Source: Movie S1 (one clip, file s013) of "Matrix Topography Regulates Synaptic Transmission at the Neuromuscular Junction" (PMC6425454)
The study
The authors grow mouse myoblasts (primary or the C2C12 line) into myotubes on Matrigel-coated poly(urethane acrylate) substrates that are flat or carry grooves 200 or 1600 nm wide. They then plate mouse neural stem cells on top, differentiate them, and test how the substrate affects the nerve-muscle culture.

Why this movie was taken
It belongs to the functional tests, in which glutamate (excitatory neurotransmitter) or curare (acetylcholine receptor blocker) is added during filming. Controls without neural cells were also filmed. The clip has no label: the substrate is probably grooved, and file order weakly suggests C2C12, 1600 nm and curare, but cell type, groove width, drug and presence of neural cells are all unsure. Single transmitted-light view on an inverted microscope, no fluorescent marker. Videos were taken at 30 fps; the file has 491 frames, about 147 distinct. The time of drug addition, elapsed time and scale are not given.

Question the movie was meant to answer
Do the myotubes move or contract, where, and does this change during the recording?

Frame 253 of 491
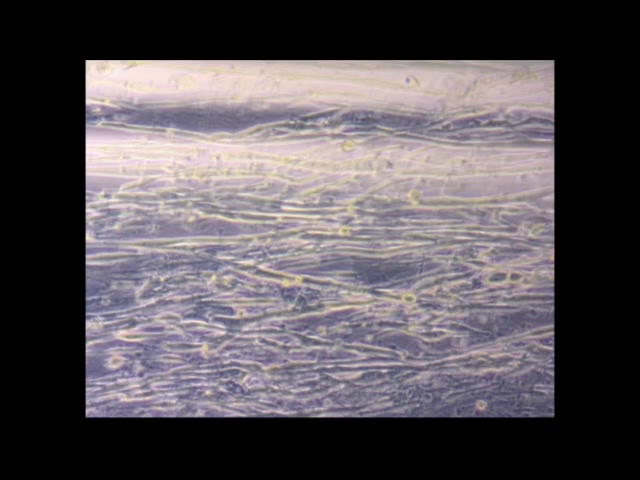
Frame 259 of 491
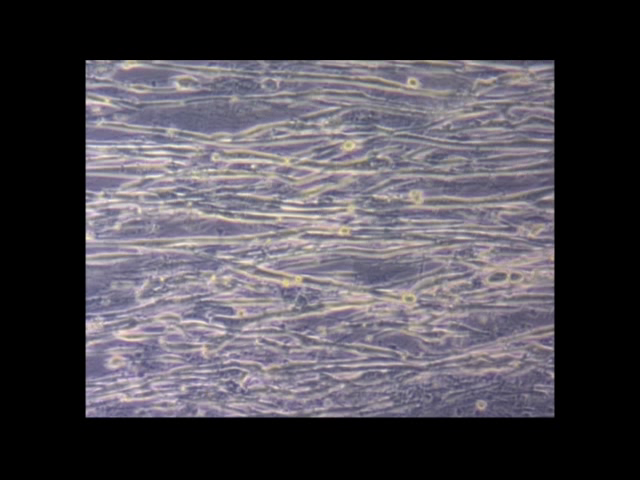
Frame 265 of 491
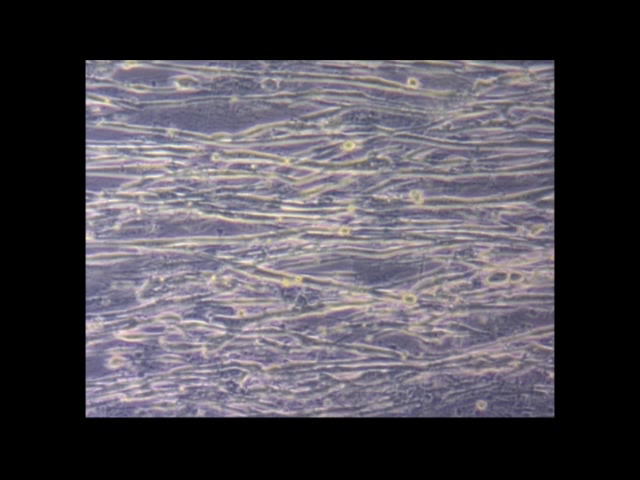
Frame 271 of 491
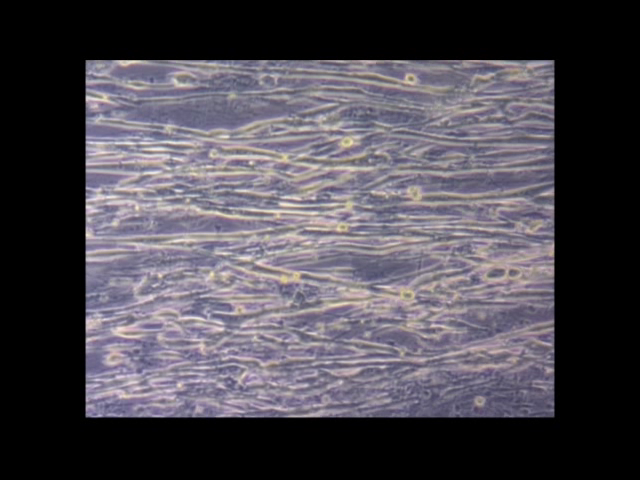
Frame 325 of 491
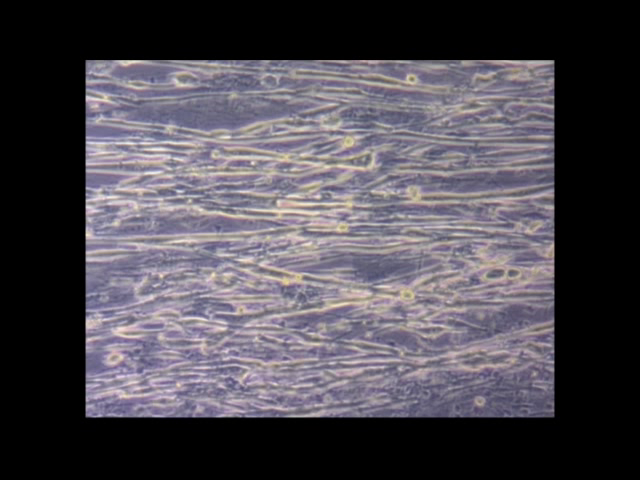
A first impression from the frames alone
A contraction front crosses many separate myotubes in about 1.4 s. Seen: after a quiet spell, fibres near one end move first, and movement then reaches the hooked myotube, the straight fibre that gains a thick end, and the looped region in that order. Fibres ahead of the front are pulled toward it and return as it passes. Established: an action potential would cross such a field between two new images, and cultured myotubes fused separately are usually not electrically coupled as a sheet. Inference: each cell is probably triggered on arrival of something outside it, such as a chemical front in moving medium, or by a calcium, ATP or stretch relay. Onset about 1.5 s after the optical disturbance fits delivery of a solution (times assume 30 fps). The background does not describe a travelling response.

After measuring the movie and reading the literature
Muscle sheet shortens in a wave after curare
In one clip matched to the paper's test of the muscle blocker curare, about a second after the apparent addition a wave of shortening crosses a sheet of cultured muscle fibres that then only partly relaxes, and one of four other drug clips shows a second clear wave, but no dye or blank-solution control says what triggers it.

What triggers this wave was not tested: the files contain no dye, scale, visible pipette or blank-solution control. What can be measured is the movement. After more than nine seconds with only small motion, a sheet of aligned myotubes shortens in a wave that enters at the right edge and leaves at the left about 1.5 s later. It is seen in 11 of 11 horizontal bands; turning points of displacement fit one moving plane (R2 0.92, about 263 px/s), six quiet windows give almost nothing by the same measure, and block matching agrees. Other timing measures fit less well and give faster speeds, and the front slows along its path. Tissue ahead is pulled towards the front, then recoils as the zone of shortening passes. Recovery is partial: displacement lasts to the end of the clip, and strain is patchy, with stretched as well as shortened stretches.

By file order, length and event times the clip matches Figure 8E, C2C12 myotubes on 1600 nm grooves with curare. The overexposed band falls at the marked addition and the 100% bar at a bodily shift of the field. The paper labels the result inhibited contraction and counts moving regions; it does not describe a wave. Its statement that contraction stops within seconds agrees with the quiet end of the clip.

Among five other movies, one has a clear front (s012, curare, 200 nm). There it runs about 61 degrees to the fibres, 192 px/s. Flat curare clips gave a poorly ordered burst (s005) and an unresolved movement (s011). A glutamate clip and a no-neuron control, the latter of poor quality, show none.

The oblique front in s012 favours a stimulus carried in the medium over conduction along fibres, although the main front follows the fibre axis. This rests on two events. Fresh medium alone is reported to raise calcium in C2C12 myotubes (PMC6200277), so an ordinary solution effect leads. Against it, the glutamate clip also received solution without a wave. Curare acting briefly as an agonist is possible, but no opened paper supports it and the no-neuron clip speaks weakly against it. Stretch relay and, less so, calcium relay remain open; most reported calcium waves are 7-50 um/s, slower than the speed guessed here.

What is new is the measured travelling shortening in two clips. The practical caution, limited to these clips, is that adding a blocker can coincide with the largest contraction recorded, which a count of moving regions does not show.

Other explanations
1) Shortening at one end with passive dragging: about 4%. For: strain is patchy. Against: the convergence zone moves across the field and shortening remains behind it. 2) Stage drift, focus or compression: about 3%. Global displacement during the wave is at most 0.22 px; a sharpness index falls only gradually, by about 4% over the clip; block matching agrees. 3) Direct push by fluid: about 5%. Against: movement first towards the source, then away, with lasting displacement. 4) ATP or gap-junction calcium relay: about 7%. Against: most reviewed waves are 7-50 um/s, though the review lists one outlier of 12.1 ms-1, and the scale here is a guess. 5) Stretch relay between neighbours: about 10%. For: tissue ahead is stretched before it shortens, and the main front follows the fibre axis. Against: the oblique front in s012. 6) Wave in the neural cells: about 4%, untested; absence in the no-neuron clip is weakly for it. 7) Action potential along fibres: about 2%, too fast (established knowledge). Within the 65% for a carried stimulus: fresh-solution effect about 28, drug agonism about 22, shear or temperature about 15.

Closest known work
Nearest: PMC6200277 (opened): adding fresh medium to C2C12 myotubes raised calcium signal immediately, cause unexplained. Same: a solution change activates myotubes. Left as new: a visible front of shortening with measured speed and direction. PMC6425454 (opened): the source; same experiment as counts, wave not described. PMC7599749 (opened): tubocurarine on nerve-muscle co-cultures, immediate halt, later irregular spasms; no initial contraction in the passages read. PMC12153901 (opened): review of intercellular calcium waves; wave spread is shared, most speeds are far lower. PMC6319706 (opened): d-tubocurarine as antagonist at fetal and adult muscle receptors; no agonism in the passages read. PMC10076327 (opened): no mention of curare. Older reports of curare depolarising embryonic or denervated muscle are recalled only; six searches did not return them.

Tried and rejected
Drift was rejected because global shifts were tiny apart from frame 271. Threshold onset gave a poorer plane (R2 0.72), partly because pulling ahead of the front counts as onset; turning-point time was preferred and the alternative speeds are reported. s011 could not be resolved into a front. s005 was tested for a front and fitted poorly (R2 0.40). The first block-matching script failed on a library argument and was rewritten. A claim of near-constant speed was dropped, as the bins show slowing. A claim of dozens of fibres was dropped, as fibres were not counted.

